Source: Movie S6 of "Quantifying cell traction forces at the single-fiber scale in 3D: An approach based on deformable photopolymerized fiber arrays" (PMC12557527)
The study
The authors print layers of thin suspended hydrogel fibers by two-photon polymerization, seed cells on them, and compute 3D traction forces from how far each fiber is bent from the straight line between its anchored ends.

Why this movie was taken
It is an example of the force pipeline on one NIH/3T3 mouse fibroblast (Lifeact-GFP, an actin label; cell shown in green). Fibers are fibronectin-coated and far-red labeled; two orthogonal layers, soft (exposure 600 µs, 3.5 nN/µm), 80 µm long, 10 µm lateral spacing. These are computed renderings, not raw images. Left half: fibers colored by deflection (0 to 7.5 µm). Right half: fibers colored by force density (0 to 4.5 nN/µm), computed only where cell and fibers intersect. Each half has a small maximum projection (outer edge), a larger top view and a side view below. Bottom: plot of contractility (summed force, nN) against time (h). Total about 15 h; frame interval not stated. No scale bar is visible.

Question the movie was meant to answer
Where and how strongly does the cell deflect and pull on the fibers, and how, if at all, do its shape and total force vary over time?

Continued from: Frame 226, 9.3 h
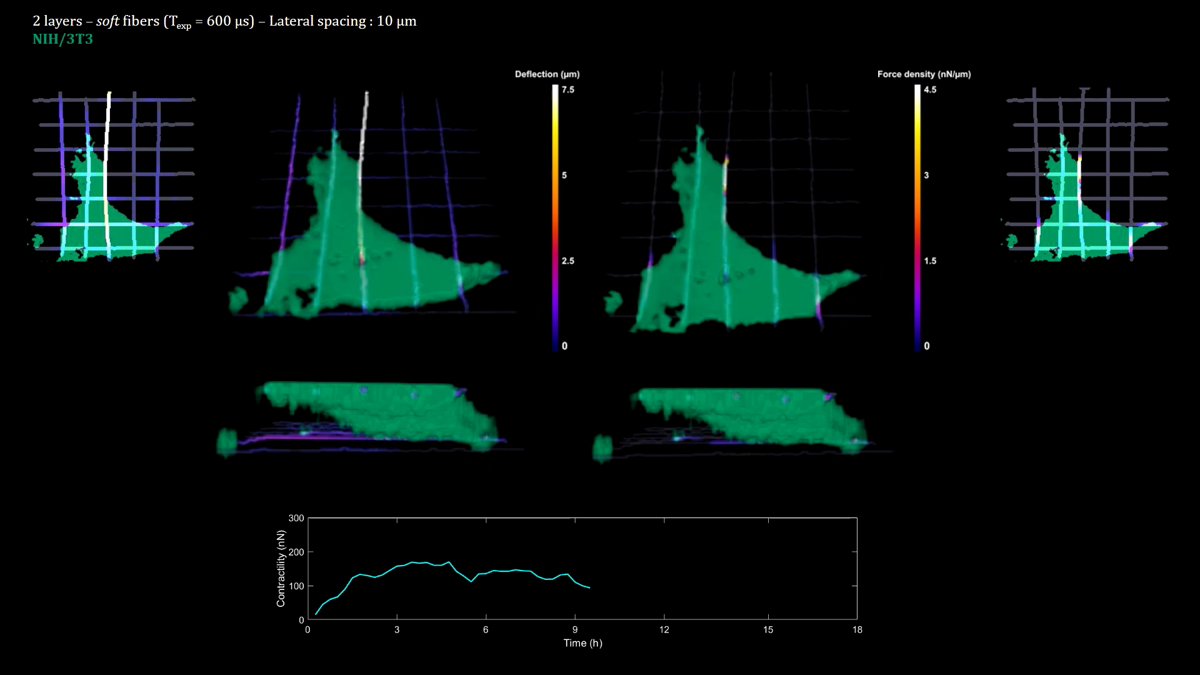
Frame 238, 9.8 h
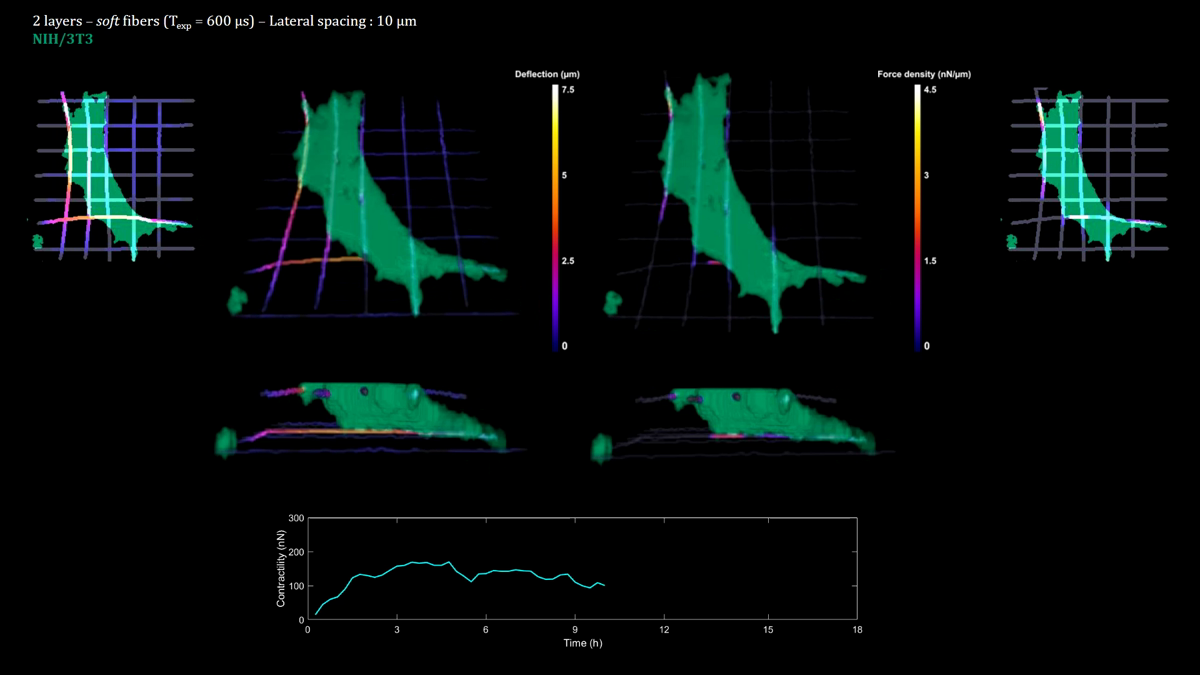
The fibroblast swings its mass back along the upper layer, the route it lost near 9 h, and gives up its broad base. By 9.5 h the arm reaches the far ends of the upper fibers while the opposite end pulls back past the fifth upper fiber to about the fourth. Contraction now pinches across the arm: the outermost and middle upper fibers bend toward each other, each by roughly 3 µm sideways, while the second between them stays nearly straight. The cell also grips the second-to-last lower fiber hard, bowing it upward by about 5 to 6 µm.

By 9.8 h the far region is a broad sheet across three upper fibers. The base corner has let go of the outermost upper fiber and most of the last lower one, and a thin process again follows the second-to-last lower fiber. The outermost upper fiber carries force density of about 3 to 4 nN/µm near its far end, so its load has moved with the adhesions.

Contractility only flickers, from about 95 to 110 and back to 100 nN, so anchors are probably being exchanged without a gain in tension. The middle upper fiber's curvature at 9.5 h is visible, unlike at 9.3 h, and by 9.8 h it has nearly straightened.

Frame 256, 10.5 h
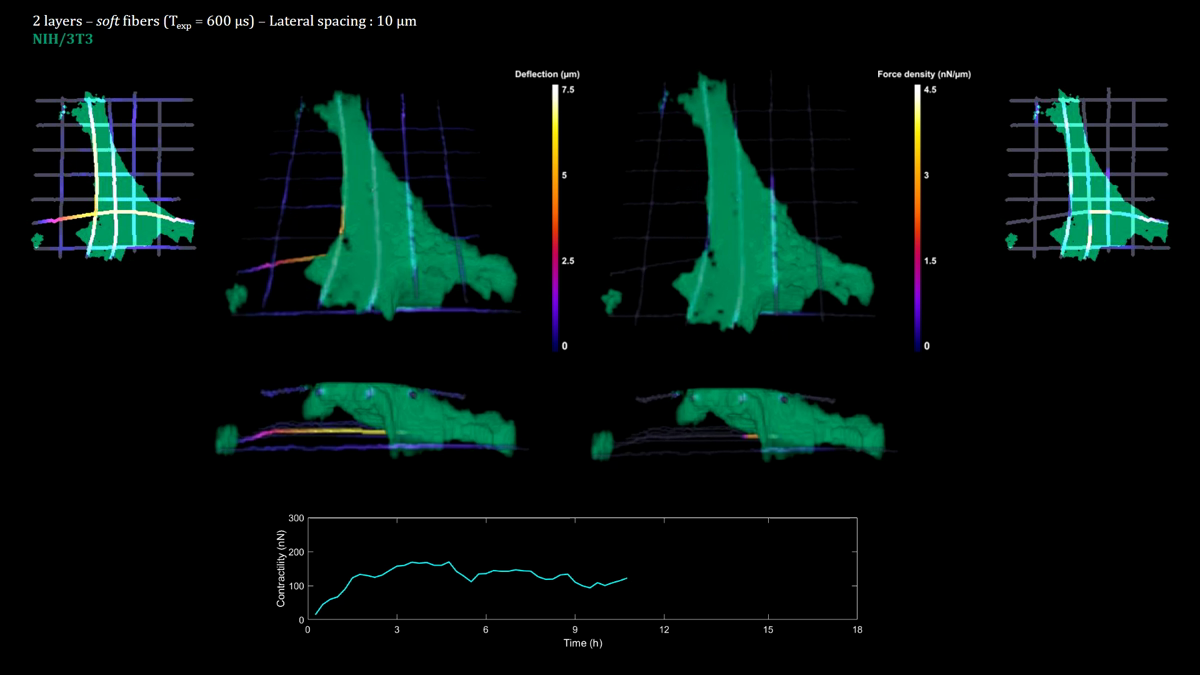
The fibroblast rebuilds its broad base across the lower fibers and finally lets go of the outermost upper fiber, yet it pulls harder overall. By 10.0 h it swaps footholds: the base tip on the fourth upper fiber withdraws while a new one runs down the second, and the thin process reaches the last lower fiber through a lacy, patchily attached front. The cell then fills the spaces between these extensions, probably by actin-driven protrusion bridging neighbouring fibers.

Meanwhile its grip on the outermost upper fiber shrinks to a ragged far tip. By 10.5 h that fiber is nearly straight, with a small speck of cell signal left on it, perhaps a torn retraction remnant. The second upper fiber becomes the edge anchor, bent by about 4 to 5 µm, and the second-to-last lower fiber bows 5 to 6 µm, with force density near 3 nN/µm.

Contractility climbs from 100 to about 120 nN. Unlike at 7.7 h, this release costs no total force, probably because new base anchors formed first.

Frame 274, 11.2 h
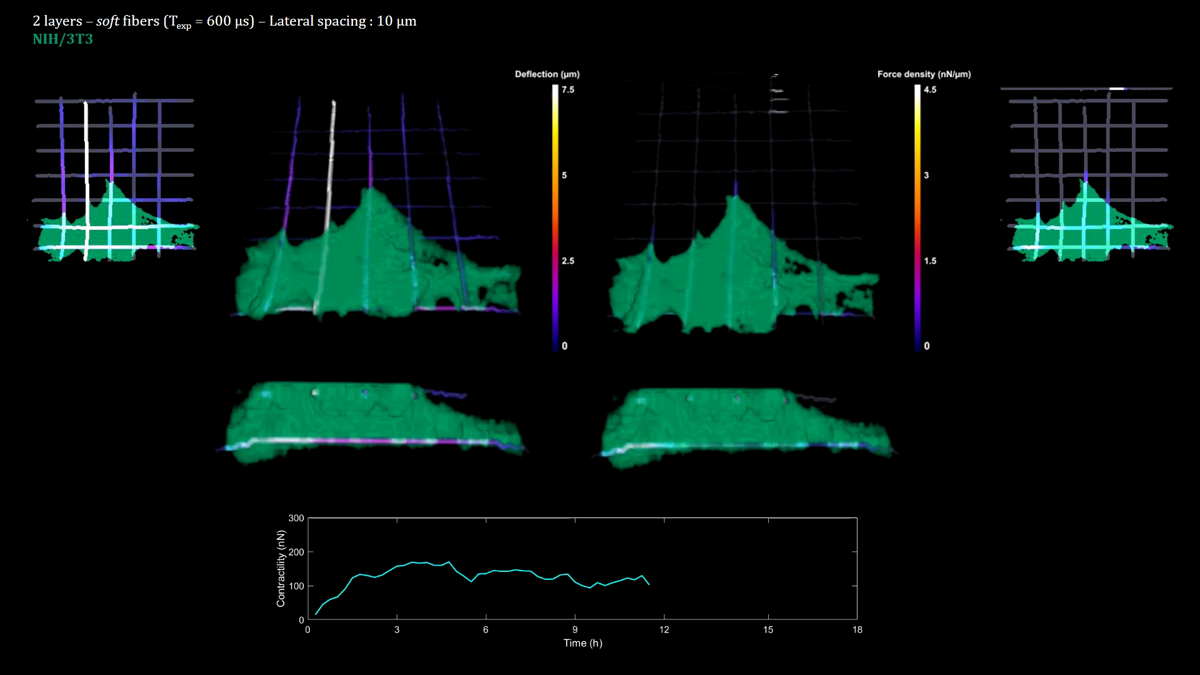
The fibroblast repeats its 9 h cycle: it builds a broad base, thins its long tail, then withdraws that tail and becomes a compact band. By 11.0 h its far grip has narrowed to a point on the second upper fiber, while the base spreads along the last lower fiber and bends it. The bow of the second-to-last lower fiber eases as load shifts. Contractility rises to about 130 nN.

By 11.2 h the tail has withdrawn across roughly four lower fibers. The opposite flank spreads outward, re-gripping the outermost upper fiber, so its release at 10.5 h was not final. The spreading edge reaches the separate speck of cell signal. In fluorescence that speck is a granular patch with no visible link to the cell beforehand, so it is probably shed material or part of another cell.

Contractility drops to about 100 nN, as expected if tension stored in the tail is lost before new adhesions mature. The second upper fiber's maximal deflection reading is probably a tracking error, since the fiber looks straight all the way to its anchored end.

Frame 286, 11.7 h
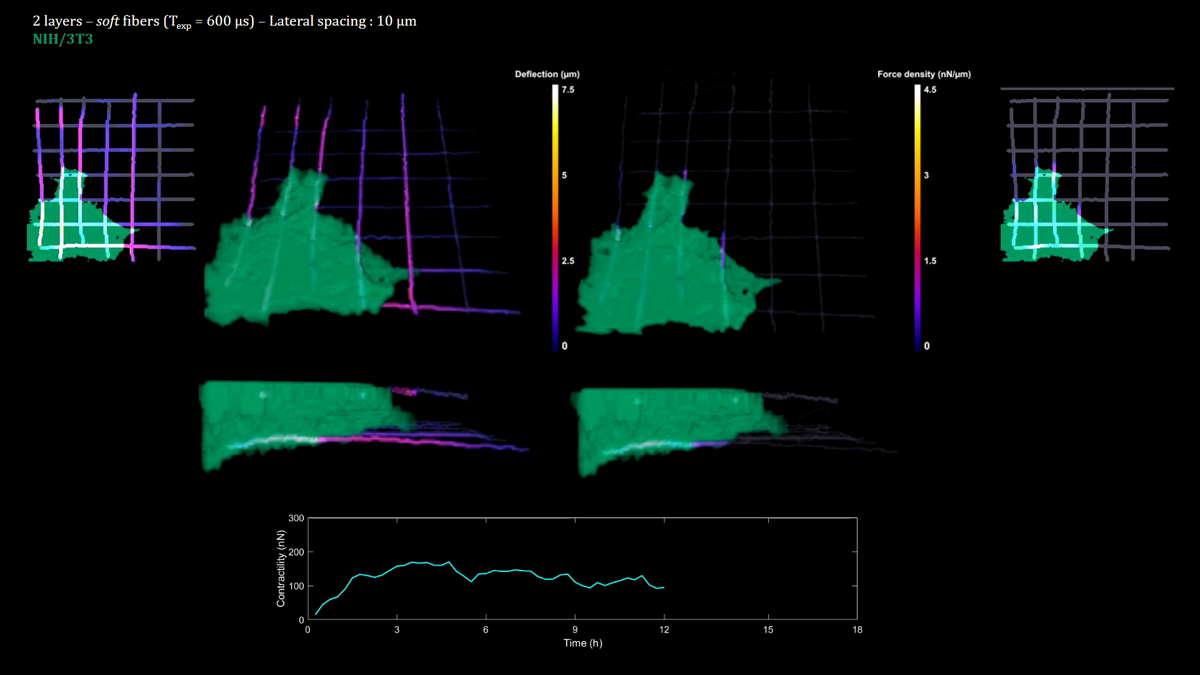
The fibroblast is moving sideways across the upper layer, giving up one end of its band and anchoring on new fiber at the other. By 11.5 h the holey sheet across the fourth and fifth upper fibers has narrowed to a thin tail. By 11.7 h this has shortened to a stub near the fourth, as expected when contraction outlasts patchy adhesion. The opposite edge spreads past the former outermost upper fiber onto a sixth, newly mapped beyond it. The apex on the middle fiber withdraws, and a blunt arm grows along the former outermost and second fibers, so the compact band was again transient.

Contractility slips to about 90 nN, then stays near 95 nN, so new contacts are not yet restoring tension. That total may be low: the edge probably already touched the sixth fiber before it was mapped, and it now runs to the border of the imaged field, so any contacts beyond go uncounted.

The second fiber's extreme reading vanishes, supporting a tracking error. New 2 µm deflections reaching distant fiber ends may partly reflect registration.

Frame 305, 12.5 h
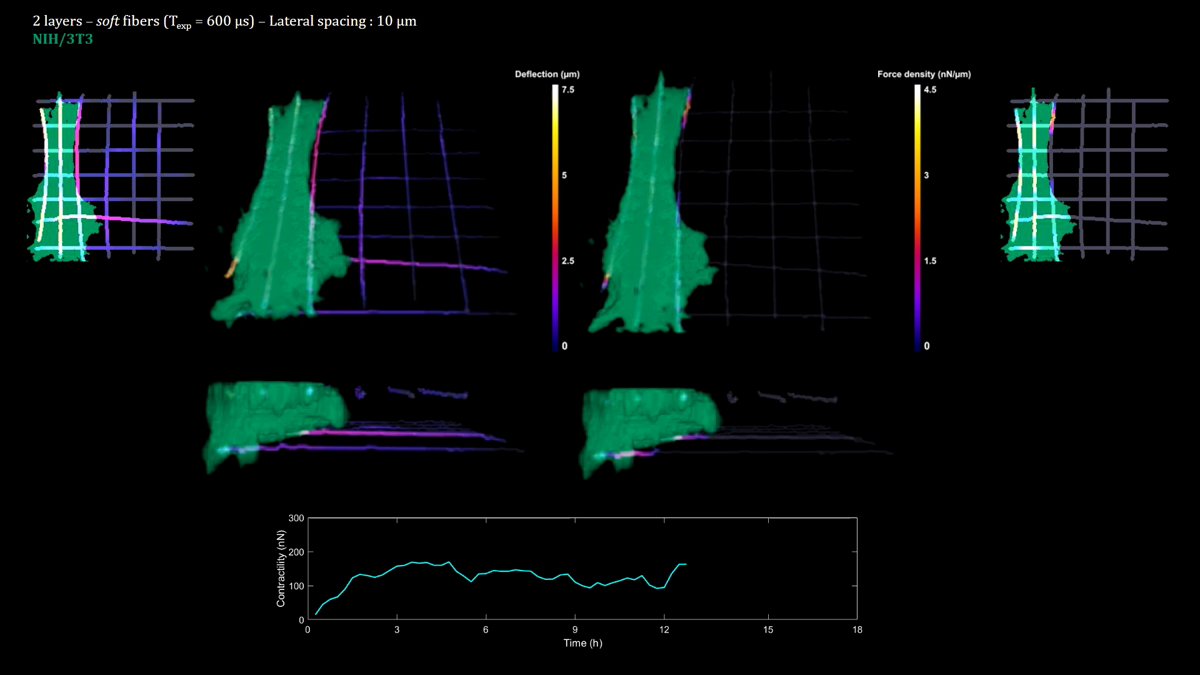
The fibroblast turns its long axis onto the upper fibers and regains nearly its earlier peak tension. By 12.0 h its arm has advanced roughly 20 to 25 µm along the former outermost fiber, while the stub retreats from the fourth. A holey sheet then joins this fiber to the sixth out to their far ends. By 12.5 h its larger holes have closed, making an elongated column, probably by fiber-guided actin protrusion. A side tip briefly pulls the middle fiber around 12.3 h, then lets go.

Contraction now pulls the two edge fibers toward each other: the sixth and second both bow inward. The last lower fiber straightens outside the cell, leaving about 2 to 3 µm on its neighbour, but its stretch beneath the cell still carries force, so load has been added in the upper layer rather than simply moved there.

Contractility climbs from 95 to about 165 nN, then levels off. New anchors probably allow real tension gain, but counting more of the sixth fiber contributes, and its high readings near the anchored ends may include tracking error.

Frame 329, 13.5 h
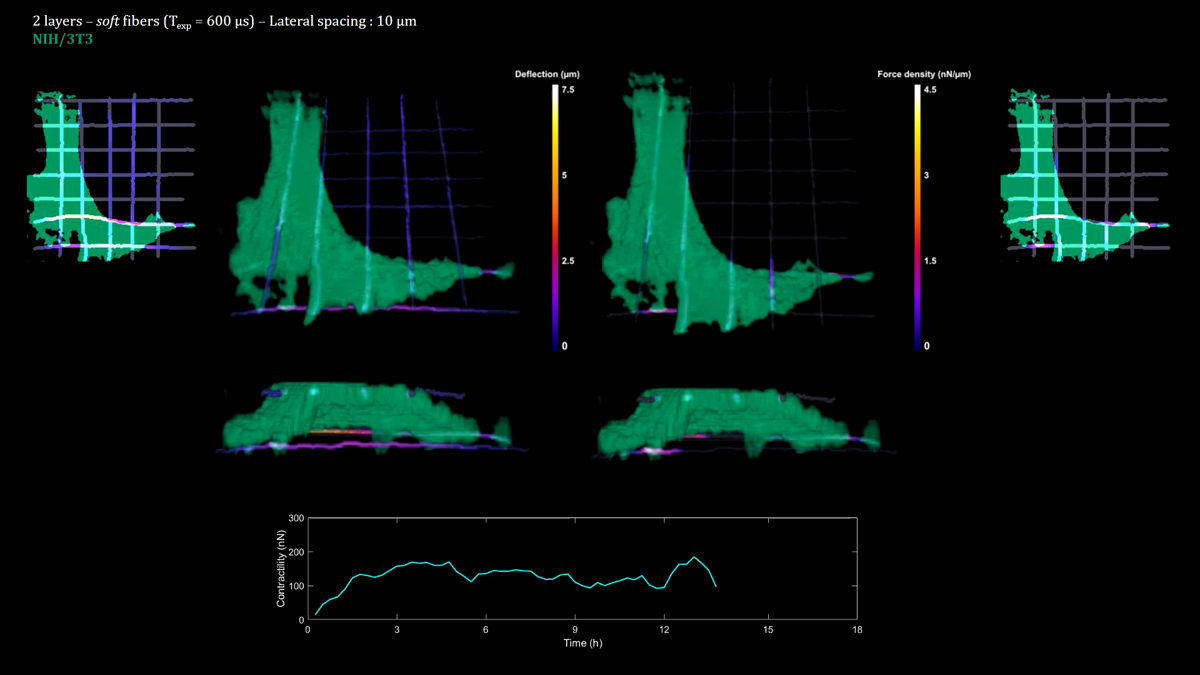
The fibroblast overloads its base on the two edge fibers, then re-spreads toward the fibers it left earlier. Contractility peaks near 185 nN at about 12.9 h. As a notch opens between base footholds, exposed stretches of the sixth and former outermost upper fibers bend inward by at least 5 µm by 13.0 h. The former outermost then relaxes to low deflection near the base, as expected if local adhesions slipped or detached. On the outer side the cell body lies against the border of the imaged field, so some of its grip is not seen.

From 13.0 h the opposite flank sends processes along the lower fibers. By 13.5 h these have merged into a tapered arm reaching past the fifth upper fiber, about 40 µm from the second, probably actin-driven protrusion along the second-to-last lower fiber. The middle and fourth fibers barely bend, so the arm is spreading faster than it loads.

Contractility falls to about 100 nN. Some loss is real, but the sixth fiber drops out of the map from about 13.3 h, while fluorescence shows actin still lining its inward-bent path. Part of the fall is therefore a lost measurement rather than lost tension.

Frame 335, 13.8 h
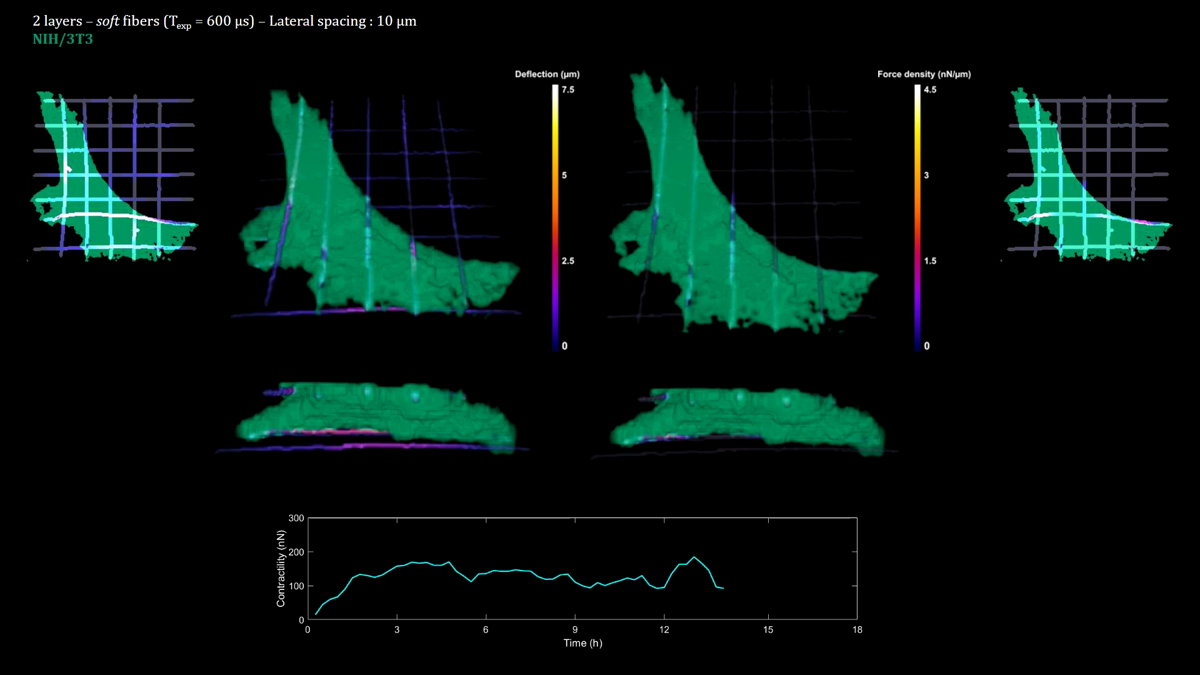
The fibroblast is shifting its mass onto the fibers it re-entered, giving up its old flank while widening the new arm. In about one time step the arm fills its concave corner and extends down toward the last lower fiber, becoming a broad sheet across the second to fifth upper fibers. Its lacy lower edge suggests an actin-driven front with patchy attachment.

The cell also loses its foothold on the last lower fiber beside the former outermost upper one, where force density had exceeded 3 nN/µm. That fiber now bends only about 2 µm, and farther toward the new sheet, so the heavily loaded adhesions probably failed or disassembled. The flank beyond the former outermost fiber shrinks to a small lobe, leaving a taut-looking concave edge along it.

The fourth fiber now bends about 2.5 µm at the sheet's edge, an early sign that the arm is taking load. Contractility stays near 95 nN, so its steep fall has stopped, with new contacts roughly offsetting lost ones.

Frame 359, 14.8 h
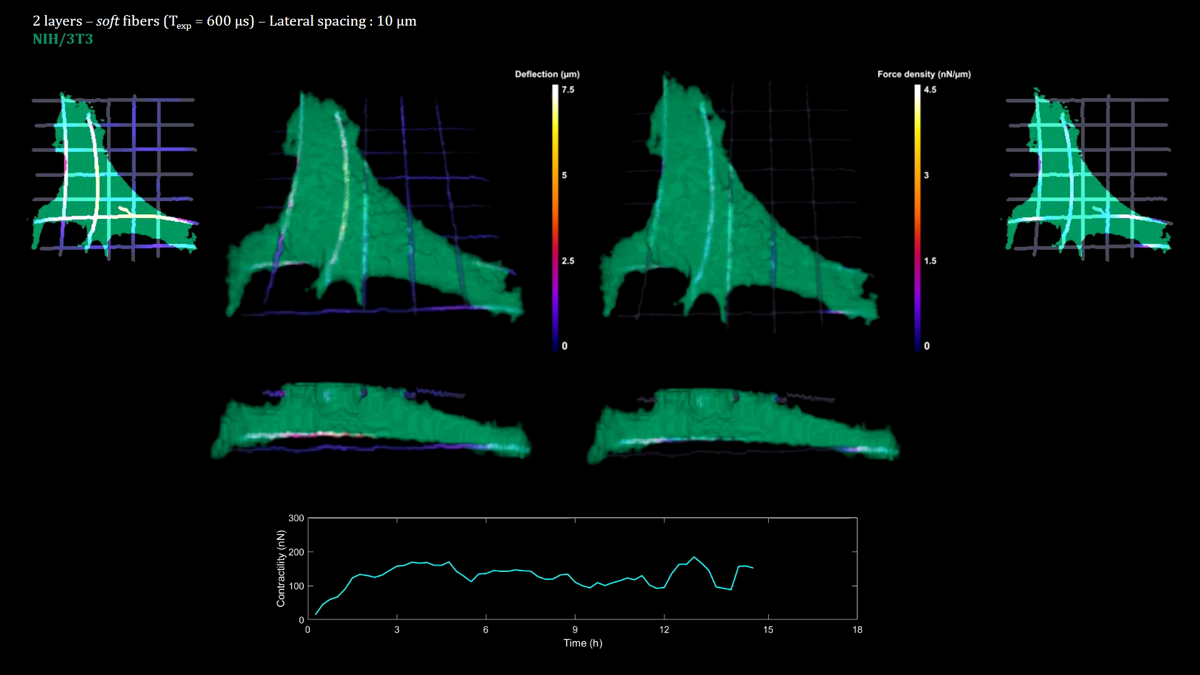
The fibroblast loads the second upper fiber against its new arm, with little change in its overall triangular shape. From 14.1 to 14.3 h that fiber bows toward the arm, its deflection rising to about 5 to 6 µm, and contractility jumps from about 90 to 155 nN. The bow is visibly curved and persists, so some gain is real. Its size is doubtful: the former outermost fiber's uniformly maximal reading at 14.5 h is probably a tracking error, and because the curve appears averaged over about three time points, one bad reading could lift all of 14.3 to 14.8 h.

The fourth and fifth upper fibers still bend little. The arm's visible load is on lower fibers instead: near its end, force density on the last one reaches at least about 2 nN/µm by 14.5 h.

The flank regrows along the second-to-last lower fiber, so its shrinkage at 13.8 h was temporary. Holes in the upper tip close, while the base retreats from much of the last lower fiber by 14.8 h, leaving taut arches between footholds. Contractility reads near 150 nN, as if the remaining anchors carry most of the load, within the same doubt.

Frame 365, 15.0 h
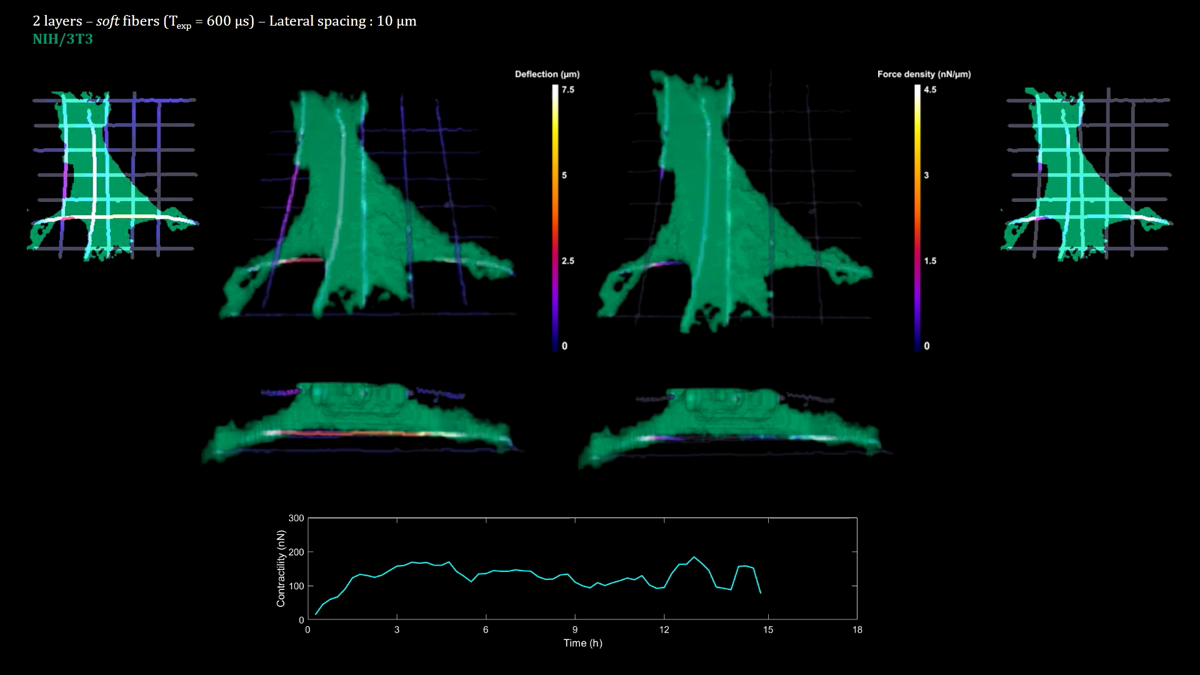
The fibroblast rebuilds its base while losing much of its measured tension. Along the second, middle and fourth upper fibers, the arches between footholds fill with a ragged, holey sheet that reaches the last lower fiber, probably new actin-driven protrusion with patchy adhesion. The upper tip also widens onto the middle fiber. Meanwhile, the long arm gives up the last lower fiber and narrows to a lacy end along the second-to-last. The old flank thins and frees a stretch of the former outermost upper fiber, which still bends about 2 µm.

Contractility falls from about 150 to 80 nN, its lowest since roughly 1 h. The second upper fiber's bow flattens, consistent with real unloading as the opposing arm and flank lose contact. However, the second-to-last lower fiber remains bowed by about 3 to 5 µm where little force is now mapped, suggesting the cell has lifted off its middle and pulls from the ends. The suspect 14.5 h reading may also be leaving the averaged curve, so the drop is probably overstated. At the end, shape and total force remain only loosely coupled: spreading at new sites does not immediately replace loaded anchors.

